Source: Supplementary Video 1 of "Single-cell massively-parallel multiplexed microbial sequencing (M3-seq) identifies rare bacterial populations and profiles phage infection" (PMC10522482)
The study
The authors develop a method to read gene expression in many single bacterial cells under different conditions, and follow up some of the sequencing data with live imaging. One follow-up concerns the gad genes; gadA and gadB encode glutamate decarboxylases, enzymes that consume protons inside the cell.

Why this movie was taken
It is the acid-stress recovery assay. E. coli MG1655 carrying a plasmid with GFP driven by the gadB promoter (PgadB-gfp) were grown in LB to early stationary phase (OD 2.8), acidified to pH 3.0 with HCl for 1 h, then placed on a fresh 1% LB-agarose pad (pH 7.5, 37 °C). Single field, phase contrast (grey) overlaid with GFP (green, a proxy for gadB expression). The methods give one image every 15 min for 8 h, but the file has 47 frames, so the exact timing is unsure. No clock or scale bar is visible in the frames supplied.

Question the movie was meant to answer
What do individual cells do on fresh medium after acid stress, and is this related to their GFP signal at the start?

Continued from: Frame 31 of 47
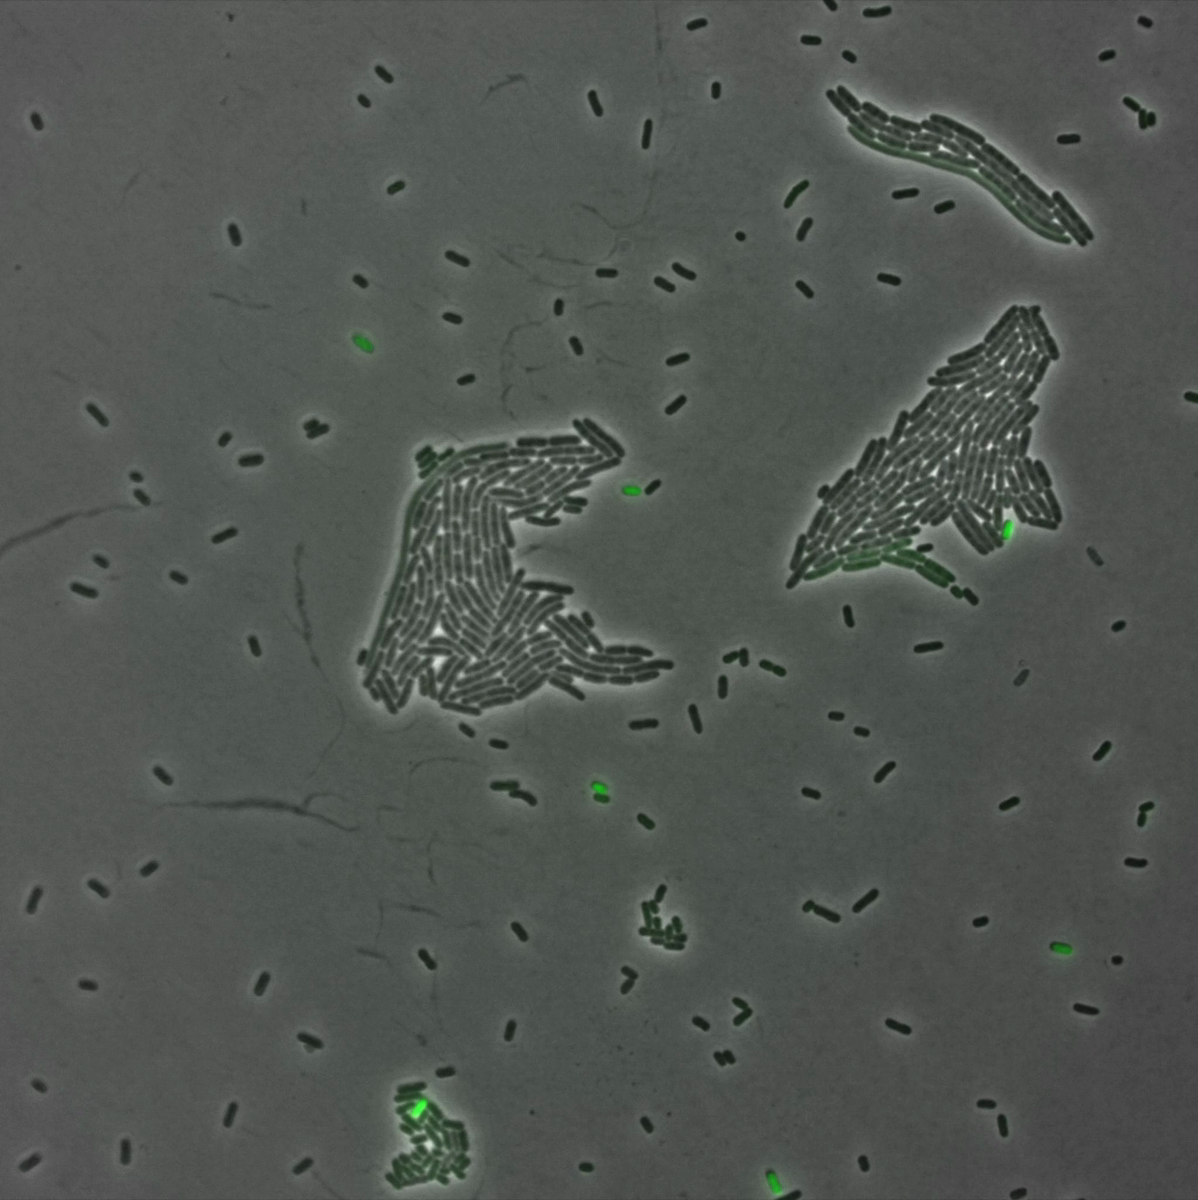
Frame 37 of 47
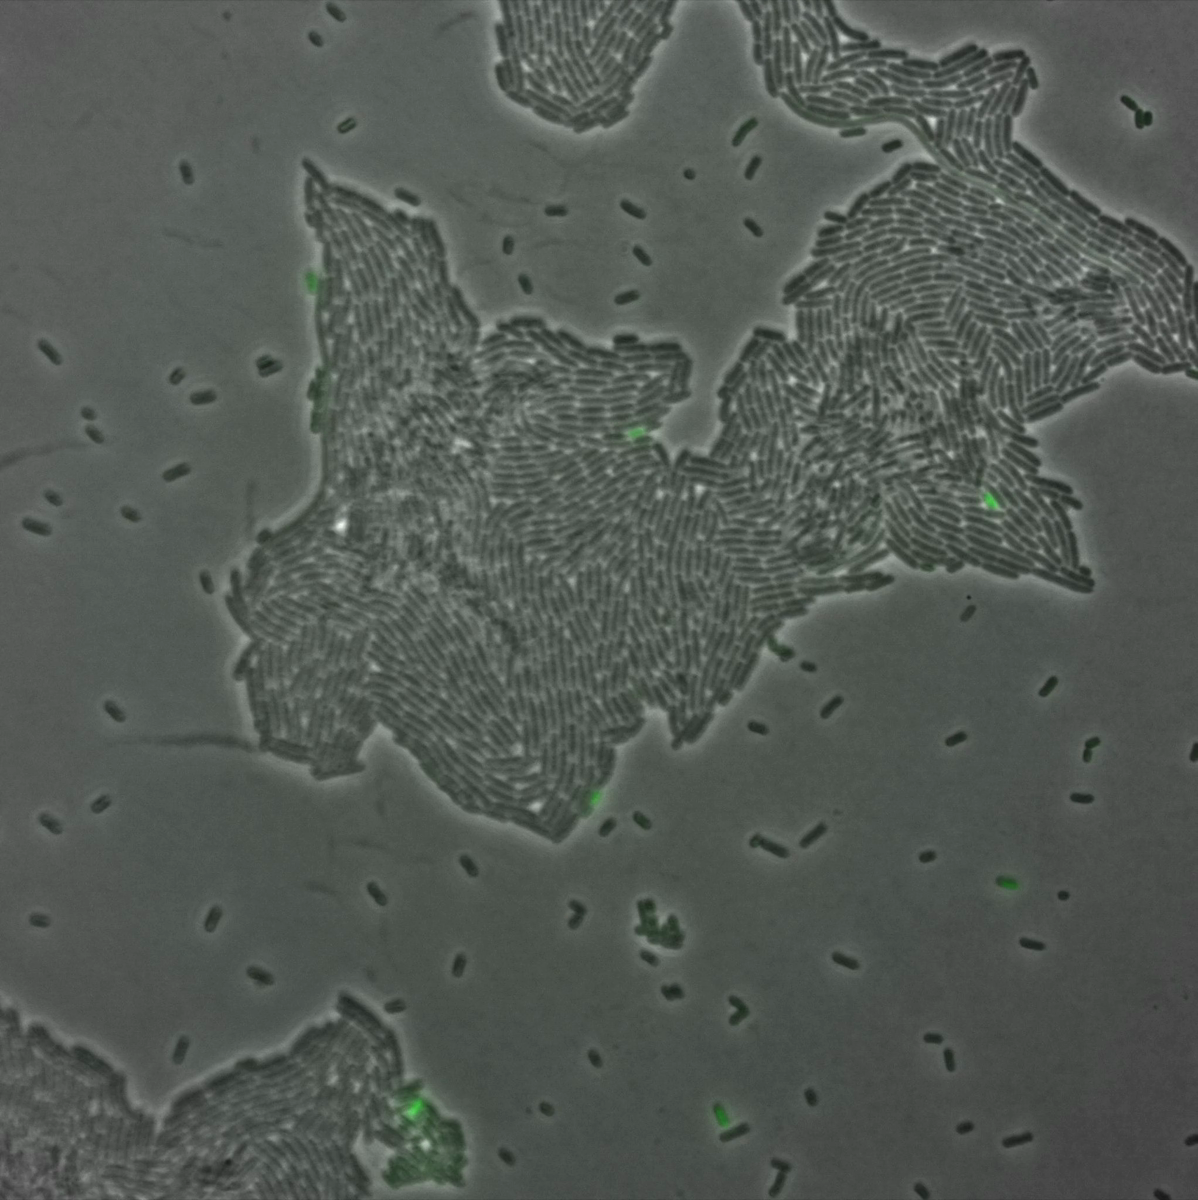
The growing lineages now compete for space rather than fighting acid damage. The central sheet meets the second lineage around frames 33 to 34 and then fuses with it, and together the traced lineages cover more than three times the area they did six frames earlier. The narrow upper-right lineage runs into the second, bends and broadens. From about frame 34, overlapping, blurred cells appear inside the central sheet, and later inside the second. Growth pressure there has probably overcome confinement by the pad, forcing cells into a second layer.

The fourth lineage is absorbed, its residual PgadB-gfp signal nearly gone. Colonies entering from above and lower left have untracked founders, so they cannot test the GFP link.

Isolated dark cells and the remaining bright ones still do not grow. The arrested bright cells pale together around frames 31 to 33, just as arrested dark cells also blur, so a focus shift explains this better than bleaching or protein turnover.

Timing carries a caveat: 15-min intervals would put this frame at 9 h, beyond the stated 8 h. If the file spans 8 h, doubling takes nearer 35 min than 50.

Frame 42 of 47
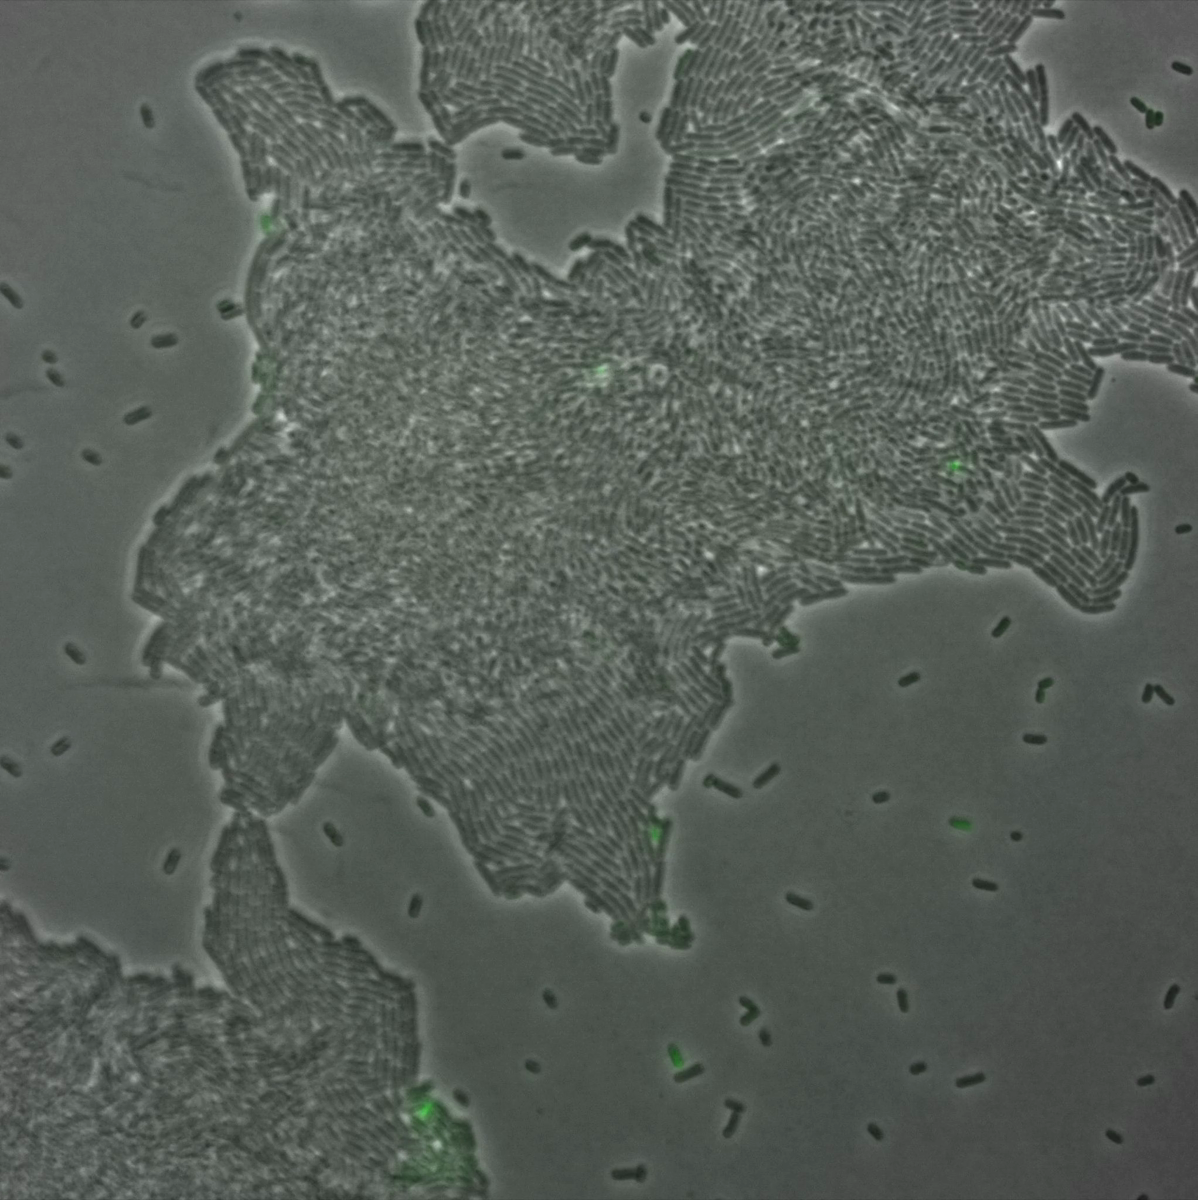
The recovered lineages are becoming one multilayered colony. The second layer, patchy before, spreads outward from the older, crowded interior until only a fringe of aligned single-layer rods remains. Cells at the rim can relieve growth pressure by pushing outward, whereas interior cells probably buckle upward. The combined footprint seems to less than double, slower than before, so much new biomass probably goes into height, though slower growth from nutrient depletion could contribute.

The notch between the first two lineages closes by frame 38, trapping a PgadB-gfp-bright cell that stays undivided and blurs as layers build around it. The central sheet reaches the clump around frames 39 to 40 and presses against it without visibly waking it, and its lower lobe meets the lower-left colony by frame 42.

Crowding does not visibly raise GFP in the growing cells, so stationary-phase *gadB* induction has probably not resumed, although plasmid loss could hide it. Isolated dark cells, including those in the shrinking pocket, and the isolated bright cells remain arrested.

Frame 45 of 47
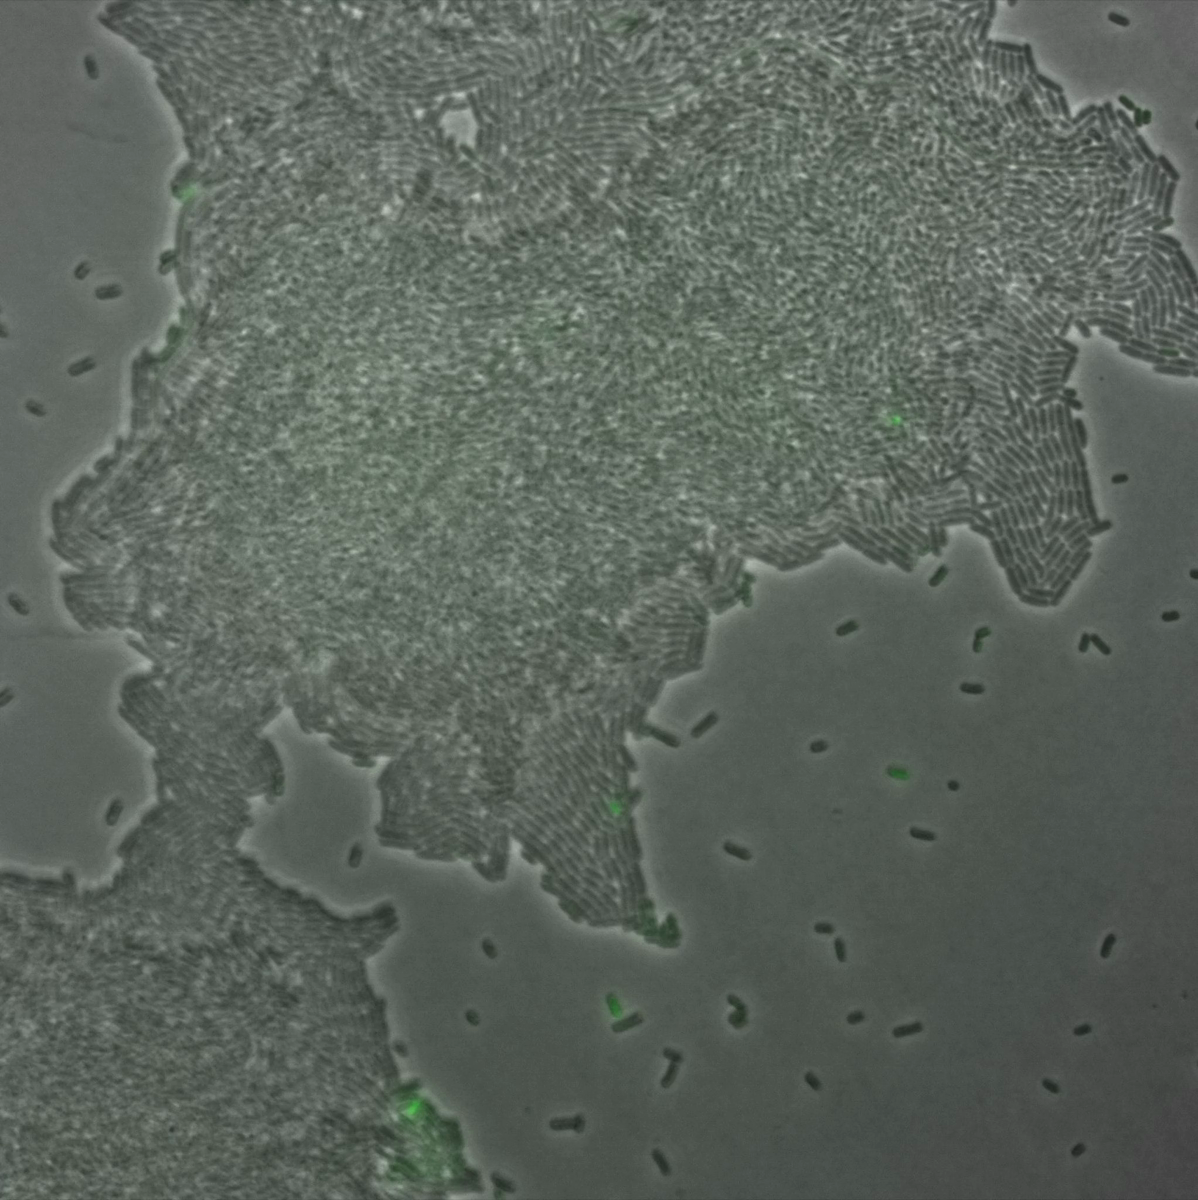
The merged colony is now closing its gaps and thickening. The pocket below the colony from above shrinks to a small hole, apparently covering the dark cells inside, and the narrow junction with the lower-left colony broadens into a continuous neck. The smooth left rim scarcely advances past its non-growing neighbours. The lower lobe presses on the clump at its tip without moving it. The clump keeps its place while free cells drift with the pad, so it is probably stuck to the glass and acts as an obstacle.

A faint, diffuse green haze builds over the oldest, multilayered interior from frame 43, while the single-layer fringe stays near background. Crowded cells with less oxygen and food may be re-entering a stationary-like state and switching *gadB* back on. But stacked cells also sum basal PgadB-gfp, autofluorescence and out-of-focus light, so the haze does not establish induction. In *E. coli* O157:H7 microcolonies in neutral gel, *gadB* stayed at a basal level with no spatial pattern [PMC10576782], which favours this simpler reading. The haze is weaker in the crowded lower-left colony, though its thickness is unknown.

Isolated cells, dark or PgadB-gfp-bright, still do not grow.

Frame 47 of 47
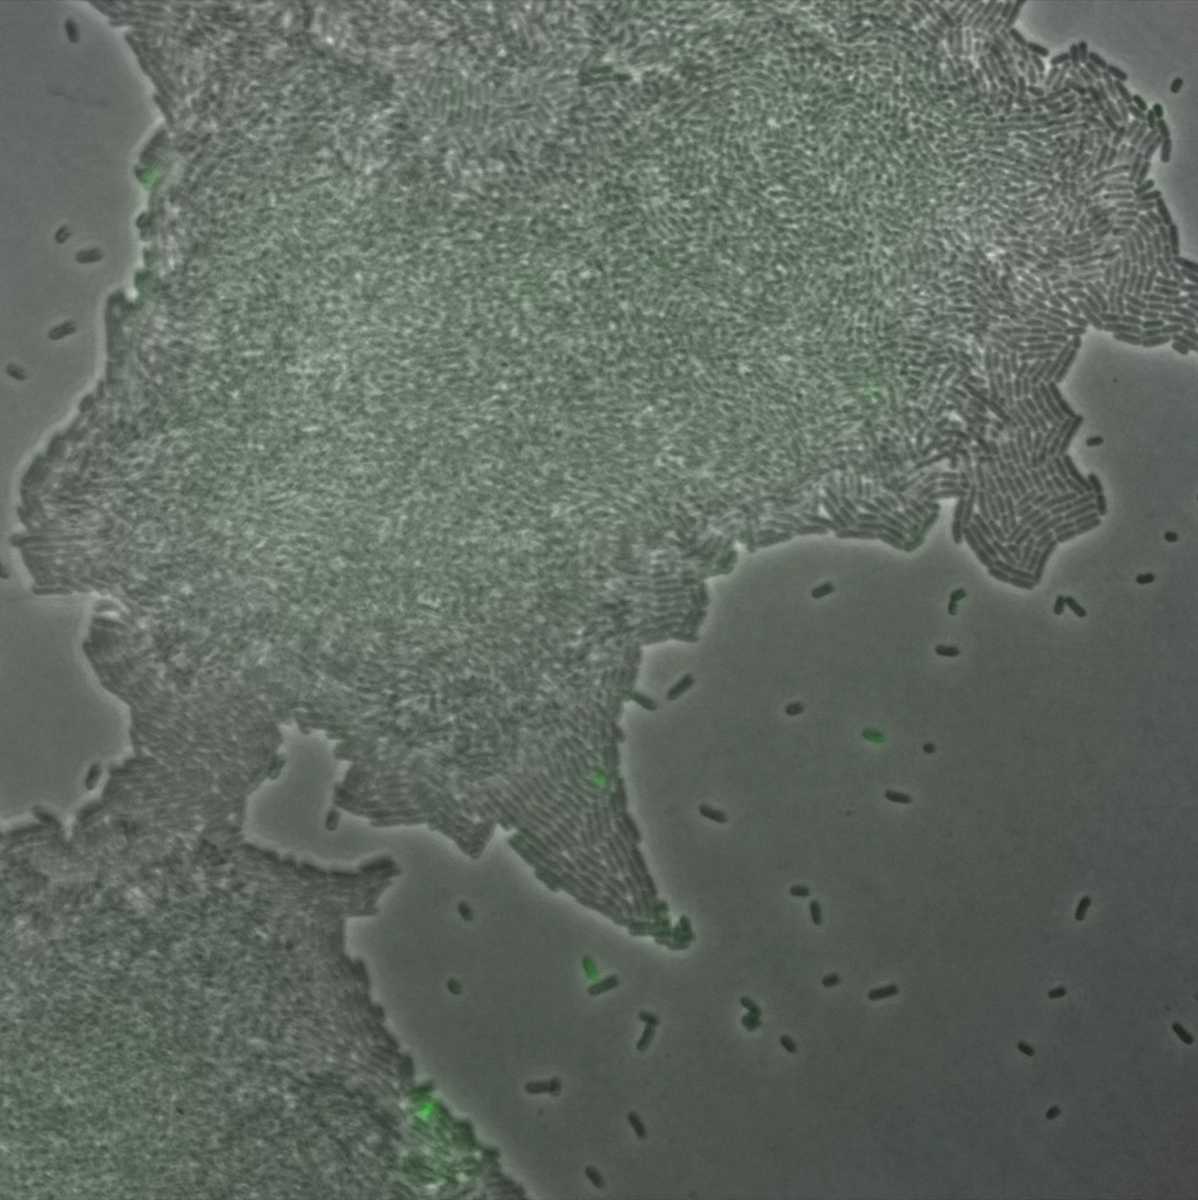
The crowded interior keeps gaining green signal: the haze brightens and spreads over the multilayered core and now also rises in the lower-left colony, while the single-layer fringe stays near background. Growth only shares inherited GFP among descendants, so old protein cannot raise the colony's total. The gain must come from material made as the colony grows, either new GFP or autofluorescence. Thickening layers with steady basal expression could produce it, and so could *gadB* switching back on as crowded cells near stationary phase. The movie cannot separate these, because layer number and expression per cell change together.

Growth continues. The small hole closes by frame 46, overlapping cells appear within the right-hand fringe, and the rim overtakes one isolated dark cell. The lower lobe and the lower-left colony spread against their non-growing clumps, which hold their place, probably stuck to the glass.

Isolated dark and PgadB-gfp-bright cells remain arrested to the end. All four traced recoveries began from bright cells, yet others stayed arrested and three lysed. High starting signal therefore marks a better chance of recovery without guaranteeing it; engulfed cells, untracked founders and the lack of a *gad* mutant limit the causal claim.

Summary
Gad decarboxylases consume cytoplasmic protons, and early stationary-phase *E. coli* express them unevenly. Thirteen of well over 100 cells began PgadB-gfp-bright. The file timing is uncertain: 15-min intervals give 11.5 h, while an 8-h recording means about 10 min per frame. Three bright cells lysed by frames 2, 6 and 7, one of them having drifted in at the edge. Four bright cells restarted around frames 8, 9, 12 and 18 (about 1.2–3 h on the 8-h scale, 1.75–4.25 h at 15 min). Their lineages doubled about every 3 to 3.5 frames (30–50 min), diluting their GFP, though two lineages each carried a long undivided filament. The lineages merged from frame 33, became multilayered, and gained a green haze from frame 43. Other tracked cells stayed arrested. The tight clumps also stayed put while free cells drifted with the pad, so they are probably stuck to the glass.

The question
The movie answers partly. After acid stress, most cells neither grow nor visibly lyse, a few restart after lags that differ by hours, and three lyse. All four traceable founders were strongly PgadB-gfp-positive, four of thirteen bright cells. They appear to be the four brightest of those that did not lyse, although the display saturates. Of 77 dark cells followed to frame 30, 75 kept their length, and the other two merged with growing neighbours and could not be judged. Chance alone is an unlikely explanation, so high starting signal marks a better chance of recovery.

It is not sufficient: other bright cells stay arrested to the end, and every observed lysis was in a bright cell. The authors report for their companion movie that GFP falls during acid, so starting signal mostly records expression from before the stress. Dark cells that were engulfed, or founders outside the field, could hide exceptions. Arrested dark cells need not be dead: in other work, cells lacking GadA and GadB became dormant-like in acid, and Gad-low cells tolerated antibiotics better [PMC13707565]. One field without a *gad* mutant or viability stain cannot separate Gad protection from a broader RpoS-protected state.

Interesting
1. Some recovered cells grow without dividing. Filaments in the upper-right and central lineages reach roughly eight or nine cell lengths by frame 31 and keep more GFP. They lengthen more slowly than their relatives, which explains less dilution. The pattern is clear, the cause uncertain; acid DNA damage and an SOS division block are plausible. Test with an SOS reporter and a *sulA* mutant.

2. Arrested cells change GFP without growing. Several bright ones gain a quarter to three quarters by frame 7, perhaps as the cytoplasm returns toward neutral. One touching a dark partner loses most of its signal between frames 8 and 16 while others hold, which suggests leakage or proteolysis. Dark cells in glass-held clumps slowly gain a faint signal by frame 30, while freely drifting dark cells do not. That could be expression without growth, or autofluorescence. Confidence in the causes is low. Test with a pH sensor, viability dyes and a promoterless plasmid.

3. All three lyses are in bright cells. Numbers are small, but high expression or plasmid load may come with a fragile envelope. Test with more fields and an empty vector.

4. The crowded interior gains green signal late. Stationary-like *gadB* reinduction is possible, but thickness alone could do it. Test with confocal imaging, a constitutive reference reporter and an *rpoS* mutant.

